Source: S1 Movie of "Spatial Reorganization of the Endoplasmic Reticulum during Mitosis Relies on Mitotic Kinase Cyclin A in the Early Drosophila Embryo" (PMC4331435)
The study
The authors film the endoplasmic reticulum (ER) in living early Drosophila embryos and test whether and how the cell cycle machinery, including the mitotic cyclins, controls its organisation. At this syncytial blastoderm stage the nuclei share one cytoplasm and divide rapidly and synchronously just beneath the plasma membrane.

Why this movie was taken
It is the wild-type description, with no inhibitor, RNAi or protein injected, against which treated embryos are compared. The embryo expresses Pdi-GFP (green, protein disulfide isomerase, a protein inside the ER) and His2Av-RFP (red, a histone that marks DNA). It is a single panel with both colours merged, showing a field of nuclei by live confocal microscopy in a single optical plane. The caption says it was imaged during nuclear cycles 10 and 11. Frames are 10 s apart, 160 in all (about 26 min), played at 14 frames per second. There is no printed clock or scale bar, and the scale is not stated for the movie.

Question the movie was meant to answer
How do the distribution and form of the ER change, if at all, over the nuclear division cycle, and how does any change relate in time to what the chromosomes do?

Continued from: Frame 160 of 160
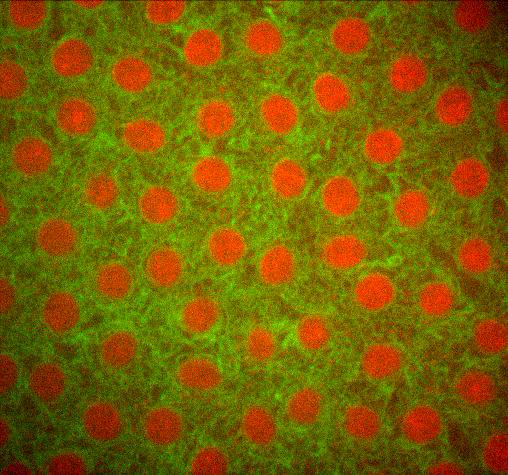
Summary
The syncytial nuclei share one ER, which the embryo reorganises with each mitosis; the movie shows two, presumably of cycles 10 and 11, with anaphases 15 min apart. In interphase (0:00) the ER is a fine, continuous meshwork with little perinuclear enrichment. Chromatin texture starts to rise at about 1:30 and ER-poor lanes open from about 2:00, dividing the ER into one territory per nucleus. By 6:20 Pdi lines each spindle envelope and builds at its poles. Chromatids part at about 7:40–8:20 inside that envelope. Polar ER softens from about 8:30, the envelope is remodelled around the daughters, and the network rejoins by about 11:00.

The sequence repeats: lanes from 13:30, envelope rim from about 17:30, dented envelopes and congression by 20:10, polar patches by 21:20, and anaphase crossing the field from 22:20 to 23:10. Polar ER is half gone by about 23:40, with rejoining by about 25:30 and interphase at 26:30. Rising and falling cyclin–Cdk1 activity probably drives the gathering and release, with unlabelled microtubules guiding ER poleward.

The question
ER distribution and form change reversibly with each division. ER clears from between nuclei at about the time chromatin first becomes textured (frames 10–21, 82–99), gathers at the envelope in prophase (21–27, 105–117), and reaches the poles before anaphase (39–49, 122–138). It stays there as chromatids part, disperses in late anaphase to telophase (50–56, 141–147), and rejoins as chromatin decondenses (59–79, 149–160).

For distribution and timing the answer is clear, because it repeats. For form it is partial: a lumenal marker in one plane cannot separate sheets from tubules or fully exclude depth changes. The movie does not test whether cyclins cause any of this.

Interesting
1. ER clearing and ER gathering look like separate steps. In the second cycle, the envelope rim sharpens over two minutes after the lanes open. Lanes do not reliably precede condensation: chromatin texture starts about 30 s earlier in the first cycle and together with them in the second. In the same study's embryo arrested in an interphase-like state (S3), lanes open and close with no congression or polar gathering. Lanes may therefore reflect the cortex bulging over each nucleus, and the rim and poles mitotic Cdk1. The two steps are fairly sure, the causes a guess. Test with a membrane marker, z-stacks and a Cdk1 biosensor.

2. ER release lags anaphase by about half a minute but is only loosely tied to it. Anaphase takes some 40–50 s to cross the field, with upper-right nuclei last, whereas polar ER there is released only 10–15 s after the rest, and spindle-by-spindle times match poorly. A signal shared through the cytoplasm, such as falling Cdk1 activity, may set release. In the same study's APC/C-inhibited embryo (S4), polar ER persists through the metaphase arrest. The lag is sure, the loose coupling moderately so, since patches vary and focus may contribute. Test by tracking cyclin B beside Pdi, and by injecting non-degradable cyclin B.

3. Midzones clear unevenly, in both cycles. Some spindles fill with meshwork while neighbours keep paired flanks or loops, some lasting into network rejoining. Uneven central-spindle disassembly may be responsible. The variation is fairly sure, its cause weakly supported, as tilt contributes. Test with labelled microtubules in three dimensions and local microtubule depolymerisation in telophase.

